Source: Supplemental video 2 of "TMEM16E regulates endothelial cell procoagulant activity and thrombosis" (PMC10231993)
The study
The authors ask how cells expose the phospholipid phosphatidylserine (PS) on their outer surface, which coagulation proteins need in order to assemble, and what this contributes to clotting. In living, anaesthetised mice they injure a small artery (arteriole) of the cremaster muscle with a laser and film the response by intravital microscopy.

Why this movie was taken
It is the companion to a movie without the drug. This mouse (probably wild type; the legend does not give the genotype) received eptifibatide, an integrin αIIbβ3 antagonist used to block platelet aggregation. Injected probes: annexin V-Alexa Fluor 647 for exposed PS (red), anti-CD42b-DyLight 405 for platelets (blue), anti-fibrin-DyLight 488 for fibrin (green), over a greyscale image of the tissue. Single panel. Recording starts before the laser injury; the methods give 2 frames per second. The printed clock runs from 0 to about 3 min 28 s. Scale bar 10 µm.

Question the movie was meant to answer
In a mouse given eptifibatide, which of the three signals, if any, appear after laser injury, where and when, and how do they change?

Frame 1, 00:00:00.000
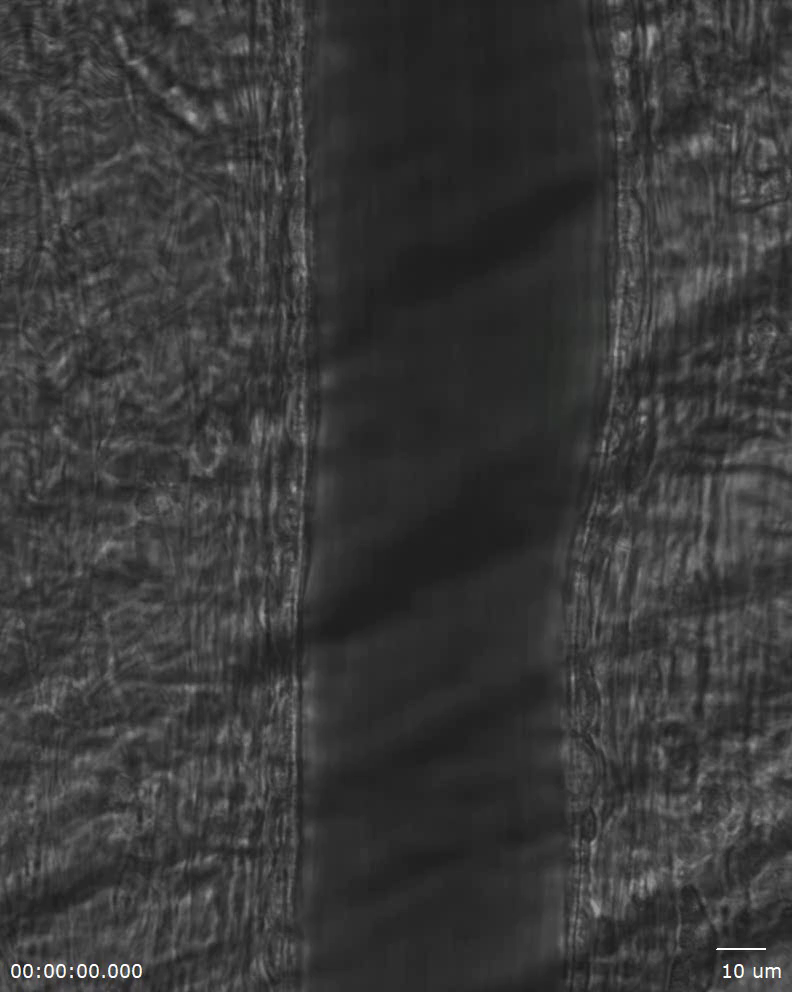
The resting arteriole of the cremaster muscle is carrying blood at speed through a lumen roughly 50-60 µm wide. Its red cells pass too fast to resolve and smear into a smooth column, while the endothelium and wrapping smooth muscle stay sharp as lengthwise lines on both sides, with muscle and connective tissue beyond.

In a healthy vessel, endothelial cells and circulating platelets keep PS on the inner leaflet of their membranes, and the endothelium restrains both platelet adhesion and thrombin generation. Injury can activate both cell types. Exposed PS then offers a surface on which coagulation complexes assemble, producing the thrombin that converts fibrinogen to fibrin. Platelets normally join one another through fibrinogen bridging activated αIIbβ3, the step eptifibatide blocks; their initial attachment through other receptors, such as the CD42 complex, should be spared. With aggregation suppressed, the experiment can ask whether the injured wall itself exposes PS and supports fibrin, or whether a platelet mass is needed.

For now the system is at its pre-injury baseline. Neither wall carries a clear deposit of annexin V, CD42b or fibrin label; the barely perceptible fibrin-channel tint beside one wall is too weak to distinguish from background. The wall looks continuous, and nothing obstructs the stream.

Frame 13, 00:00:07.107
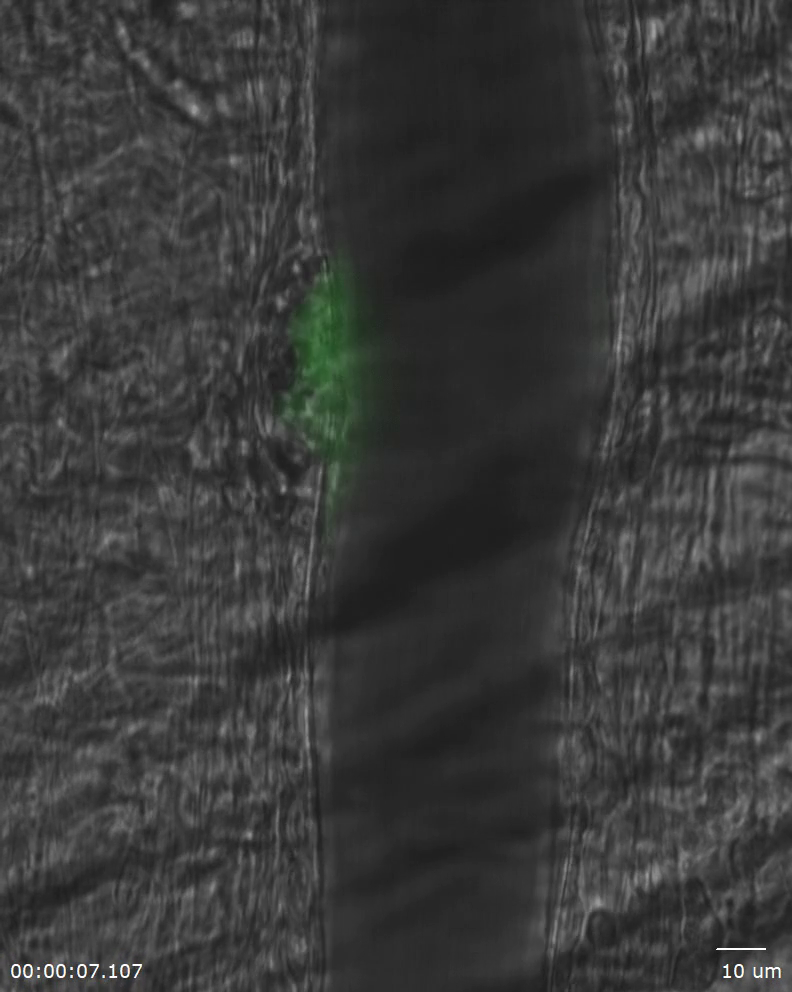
The laser has broken the arteriole's wall on one side, and the fibrin channel lights up at once. The wall was intact with no clear signal at 6.1 s; by 7.1 s its lengthwise lines are disrupted and pushed outward over roughly 40 µm. Fibrin-channel signal fills this pocket and blurs a few micrometres into the lumen, with a faint tail along the adjacent wall.

Injury probably exposes tissue factor from the wall and surrounding cells to plasma, which would start thrombin generation. But this signal rose within a second, very fast for a polymer that usually builds over tens of seconds. The drug-free companion movie shows the same kind of flash at its own laser injury, where it vanishes after two frames. Leaked antibody-containing plasma or fluorescence from laser-damaged tissue is therefore a likelier source than fibrin.

Neither annexin V nor CD42b is detectable. Slow annexin V binding could hide early PS, and it is uncertain whether those probes were being recorded at the moment of injury. Blood still streams past.

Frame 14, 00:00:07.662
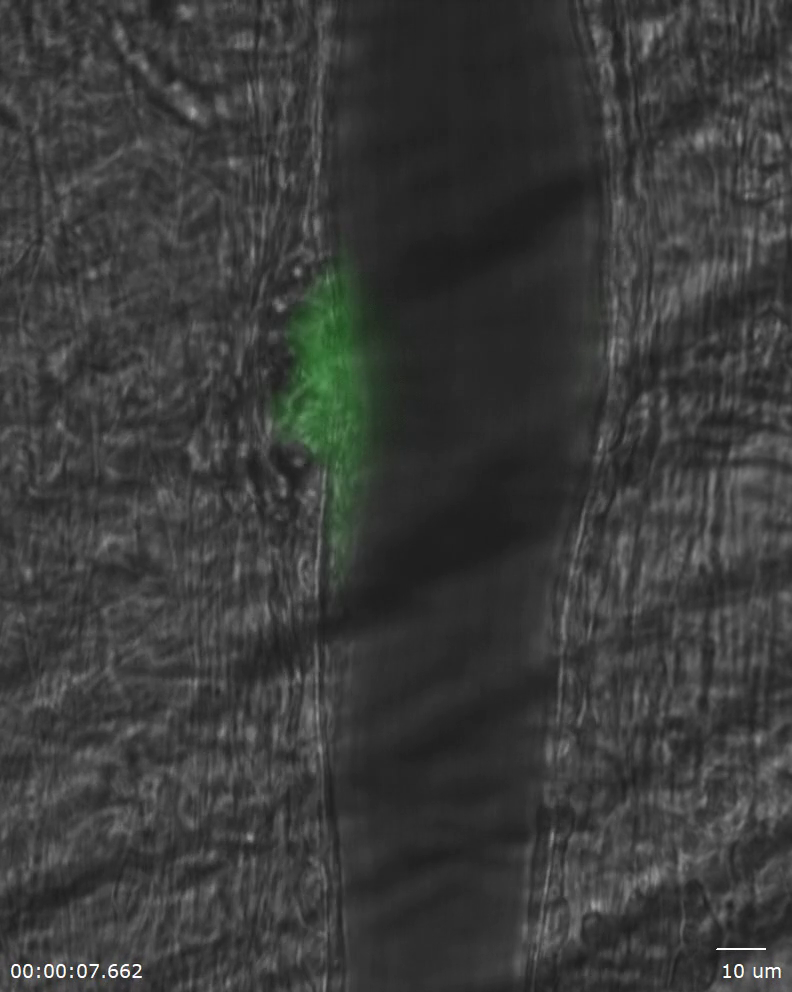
The arteriole is narrowing around its fresh wound. Both walls have moved inward in about half a second, by roughly 8 µm at the narrowest part beyond the wound (about 48 to 39 µm) and by about 5 µm elsewhere, while the surrounding tissue largely holds its place. Smooth muscle contraction triggered by injury is likely, but a pressure drop with elastic recoil could contribute at this speed.

The fibrin-channel signal also gains brightness and reach. It fills the pocket more evenly, and its tail along the inside of the adjoining, still-continuous wall lengthens by about 12 µm. Fluorescent material released by the injury and caught in slow near-wall flow could do this. Nascent fibrin carried downstream is less likely, because the flash in the drug-free companion movie brightens and spreads in the same way over its two frames.

Annexin V and CD42b remain undetectable, so no measurable platelet deposit or PS exposure accompanies this spread, with the same doubt about whether those probes are being recorded.

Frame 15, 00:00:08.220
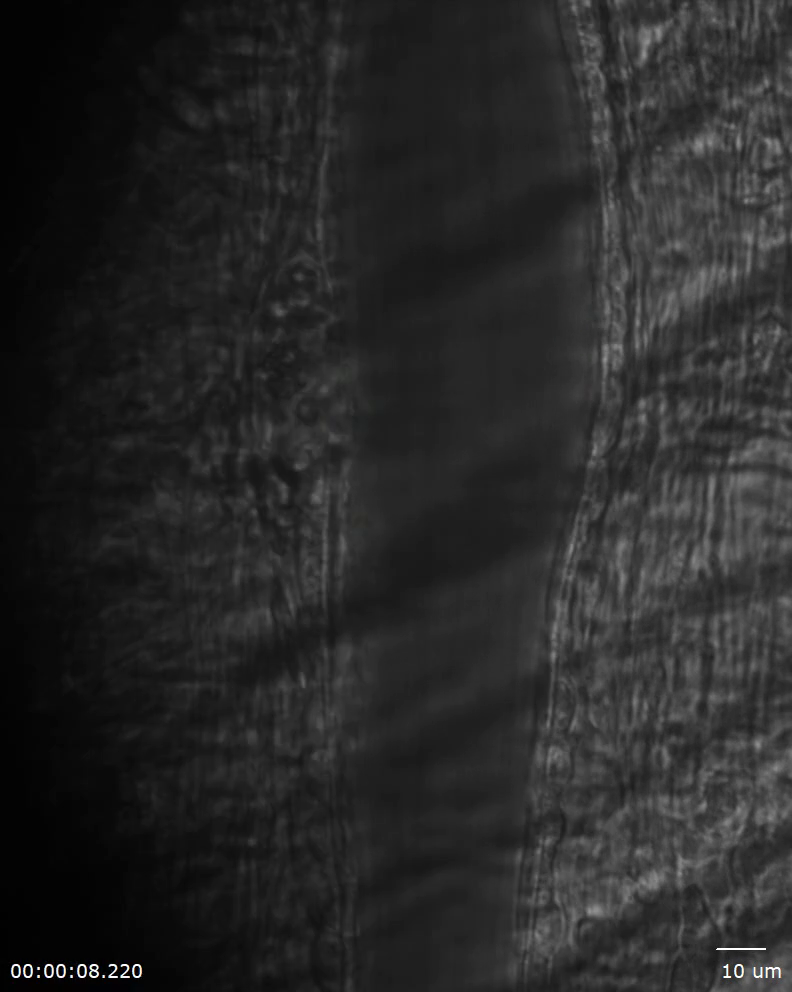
The arteriole is still tightening around its wound. Both walls have moved inward, taking the lumen beyond the injury from about 46 to 41 µm, while landmarks in the neighbouring muscle hardly shift. This continued narrowing fits smooth muscle contraction, perhaps with elastic recoil, and blood still fills the lumen as a smooth column.

The fibrin-channel signal has disappeared from both the pocket and its tail. Fibrin anchored in tissue should not dissolve in half a second, and no detaching clot is seen, so the flash was probably not fibrin. Transmitted light also darkens sharply across the wounded side, and the drug-free companion recording goes fully blank at the same step after its flash, so the light path is probably being switched once the injury is done. This frame therefore cannot count as evidence against fibrin, annexin V or CD42b binding.

The pocket now shows rounded, refractile bodies a few micrometres across, bordering the lumen. They are probably swollen or blebbing wall cells, or trapped blood cells; their identity is uncertain.

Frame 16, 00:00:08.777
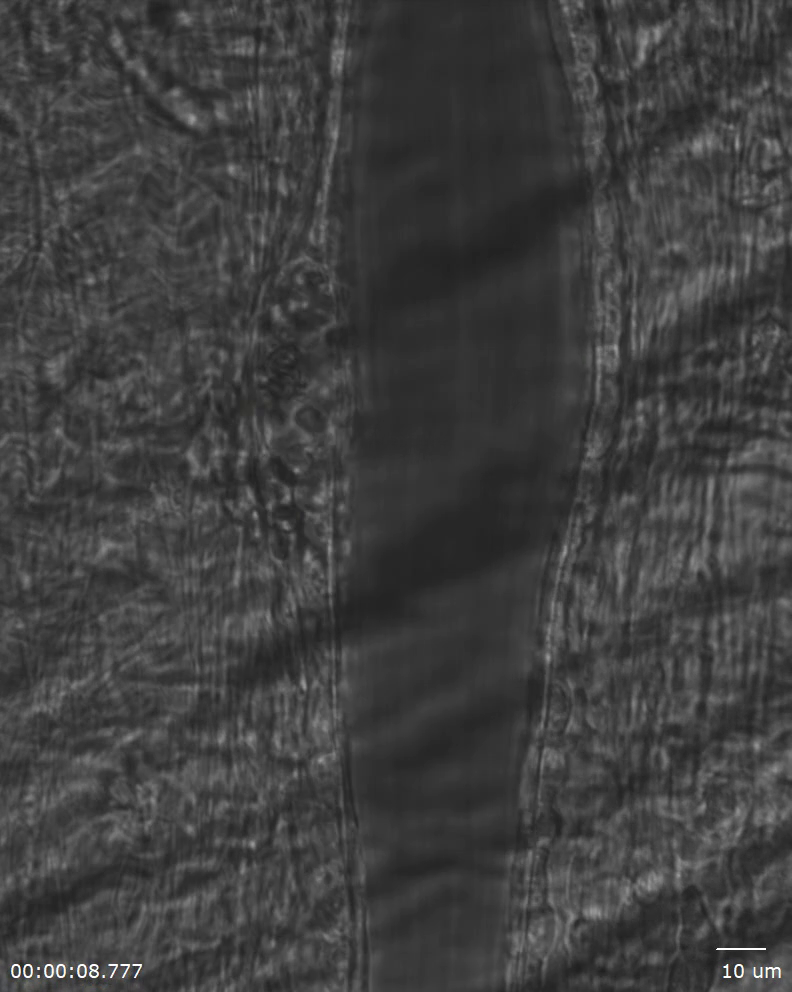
The arteriole is still constricting, but more gently. Away from the wound, the lumen has lost only about 2-3 µm in this half second while the neighbouring muscle stays nearly still, which fits smooth muscle contraction outlasting any immediate elastic recoil. Blood still fills the lumen as a smooth column.

Transmitted light has returned to the wounded side, yet no fibrin-channel signal is detectable. The flash therefore left nothing visible behind, as expected of leaked antibody-containing plasma or laser-induced fluorescence rather than fibrin anchored in the wall. Annexin V and CD42b are also undetectable. None of these absences is firm, because fluorescence recording may not yet have resumed after the injury.

The damaged wall now stands out as an elongated pocket, with its outer layers bowed around crowded bodies. One ring-like body, about 5-6 µm across, is the size of a mouse red cell, so blood has probably entered the wall; swollen or blebbing wall cells remain possible. No obvious plug projects into the lumen.

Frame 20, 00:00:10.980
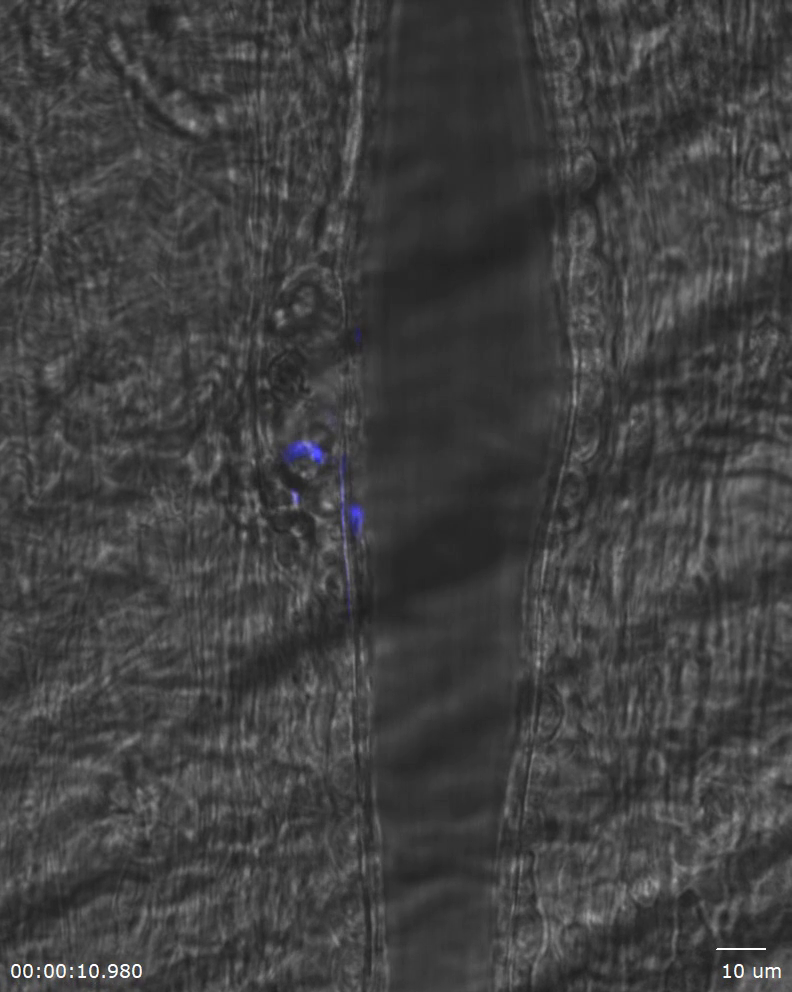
Platelets have now bound at the wound, as a few small deposits rather than a growing mass. CD42b signal is absent at 9.3 s and present at several sites by 9.9 s. An arc about 8 µm wide caps a rounded body inside the damaged wall, a thin line follows the luminal edge, a small fleck marks that edge at the wound's other end, and a patch about 6 µm long sits on the lumen side. A longer streak bulging into the lumen is gone half a second later, probably weakly tethered platelets swept away, as expected when attachment is spared but αIIbβ3 bridging is blocked.

The simultaneous onset suggests that fluorescence detection had been interrupted, so platelets may have arrived earlier, and the absence of all three probes in the frames just before is unreliable. Annexin V and fibrin remain undetectable.

The arteriole narrows further, from about 37 to 29 µm beyond the wound, while the neighbouring muscle stays nearly still, which favours active contraction. Rounded profiles in the opposite wall may be circular smooth muscle cells, but focus affects how clearly they show.

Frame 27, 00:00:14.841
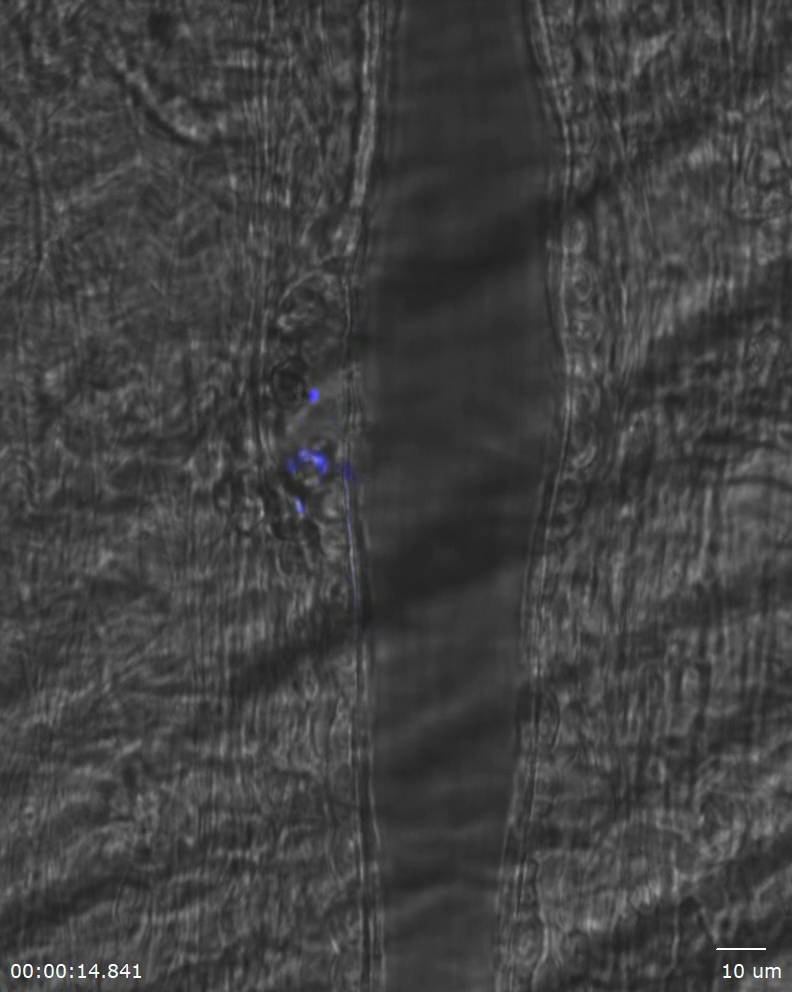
The platelets are attaching at the wound, but the larger deposits on the lumen side cannot hold. The CD42b patch there slid about 4-5 µm along the wall in half a second and was gone by 12.1 s, with only a faint patch briefly seen farther along. This gives the likely direction of flow, and it fits GPIb-type tethers that form and break under shear while αIIbβ3 cannot secure firm attachment. Smaller deposits last longer: the thin line and a small patch at the luminal edge fade but remain, and the fleck at the upstream end stays until about 14.3 s.

Inside the damaged wall, sheltered from flow, the platelets stay. The arc now wraps further around its rounded body as a thin, patchy rim, and probably consists of individual platelets coating a damaged cell. A small cluster brightened nearby, then a compact spot appeared a few micrometres upstream, probably the same platelets carried by slow eddies or leakage within the pocket.

Neither annexin V nor fibrin signal is clear, so these platelets have not yet produced measurable PS exposure or fibrin. Narrowing has bottomed out beyond the wound, where the lumen is starting to reopen, but upstream it still lost 2-3 µm. Blood still flows.

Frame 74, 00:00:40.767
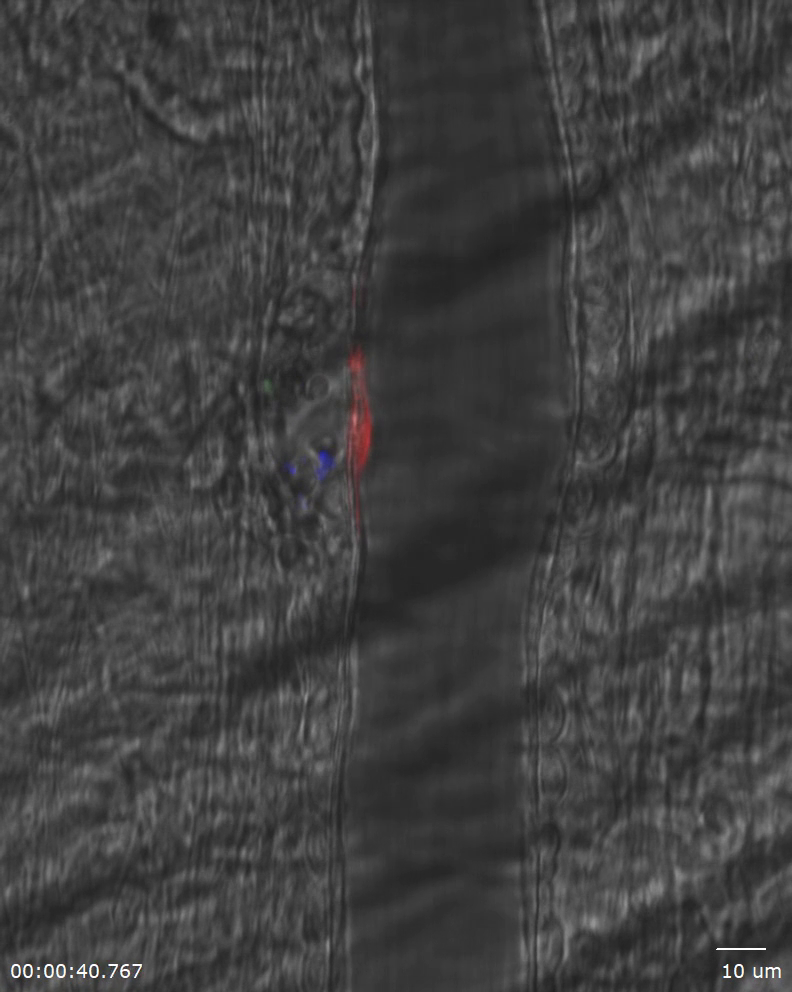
Cells lining the wounded wall are now exposing PS, while the platelet deposit shrinks. Annexin V first appears faintly at 17-18 s, about 11 s after injury, at the luminal edge and a smaller site upstream. It then brightens steadily and joins into a strip roughly 35 µm long, with thin extensions both ways along the wall. Its spindle shape, bulging 4-5 µm into the lumen, suggests one or two damaged endothelial cells, probably with calcium-driven scrambling of their membranes.

CD42b does not overlap this strip, making a platelet source less likely. But the brief CD42b streak at 9.9 s lay along the same stretch, so platelet fragments left there, or CD42b shedding, could still contribute. Inside the pocket, the platelet arc has broken into a dimmer clump and small remnants, and the upstream spot has gone, consistent with poorly anchored platelets leaving.

A faint fibrin spot appears near 36 s and brightens slightly on the pocket's outer side, away from detectable PS, perhaps where tissue factor is exposed. Beyond the wound the arteriole is relaxing, its lumen widening from about 30 to 36 µm; upstream it narrows slightly more until about 27-30 s before relaxing.

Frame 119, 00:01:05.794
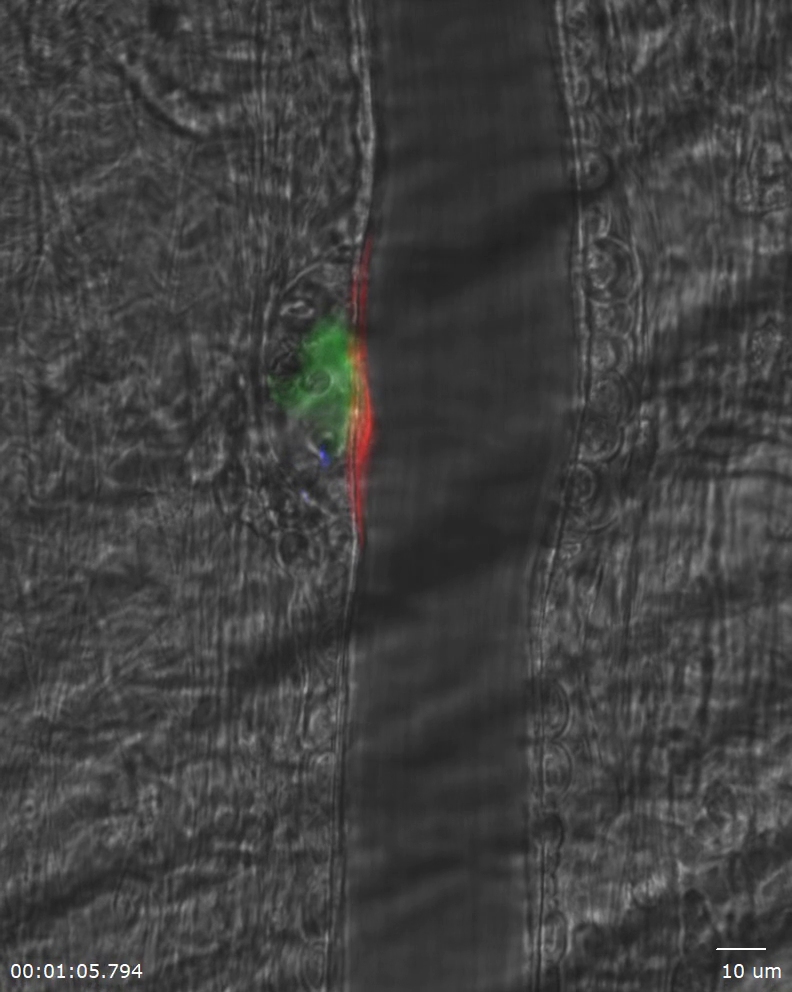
Fibrin is now polymerizing through the damaged wall beside the PS-exposing cells, while the platelet deposit dwindles. By about 45 s it has two fronts, the original outer spot and a new haze against one end of the annexin V strip. They merge by 49 s, then thicken and spread along the strip's wall side into a mesh roughly 17 by 29 µm around the ring-like body. This lag and persistent growth fit true fibrin, unlike the early flash.

The annexin V signal more than doubles and its thin extensions lengthen, reaching about 60 µm in all, so PS exposure has probably spread to neighbouring endothelium. PS preceded most of the fibrin and now borders it, consistent with endothelial support for thrombin generation but not proof. Fibrin stays out of the lumen, probably because tissue factor lies in the wall and blood flow dilutes thrombin. CD42b has shrunk to two specks outside the main mesh.

The arteriole keeps relaxing, by another 1-3 µm and most on the upstream side.

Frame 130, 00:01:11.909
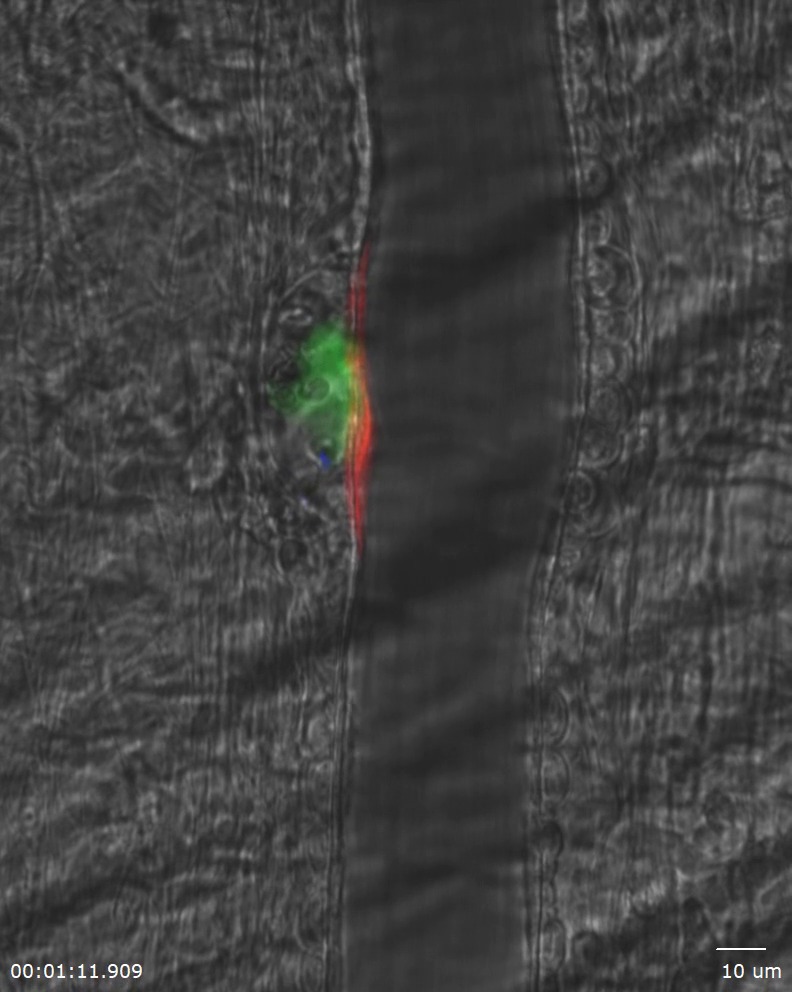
Fibrin is now densifying more than spreading. Over these six seconds its signal rises by about 30%, most of all next to the PS-exposing lining and around the ring-like body, while its outer boundary hardly moves. Continued thrombin activity is probably adding fibers to the existing mesh, although gradual antibody binding to fibrin already formed would also brighten it.

The PS-exposing lining is strengthening too. Annexin V gains about a tenth overall and about a fifth in the half that extends past the fibrin, where fibrin glow cannot explain it. The strip keeps its shape and roughly 60 µm length, with at most a slight advance at one tip, so the same endothelial cells are probably exposing more PS, or annexin V is still reaching PS already exposed, while spread to new cells has slowed.

Fibrin signal increasingly overlaps the strip along its middle, so polymer is probably building against or between the PS-exposing cells, which fits coagulation complexes working on their membranes. Out-of-focus light from the thickening mesh could give the same overlap. The two CD42b specks persist without recruiting others, so fibrin is increasing without a growing platelet mass. The lumen stays open, its width essentially unchanged.

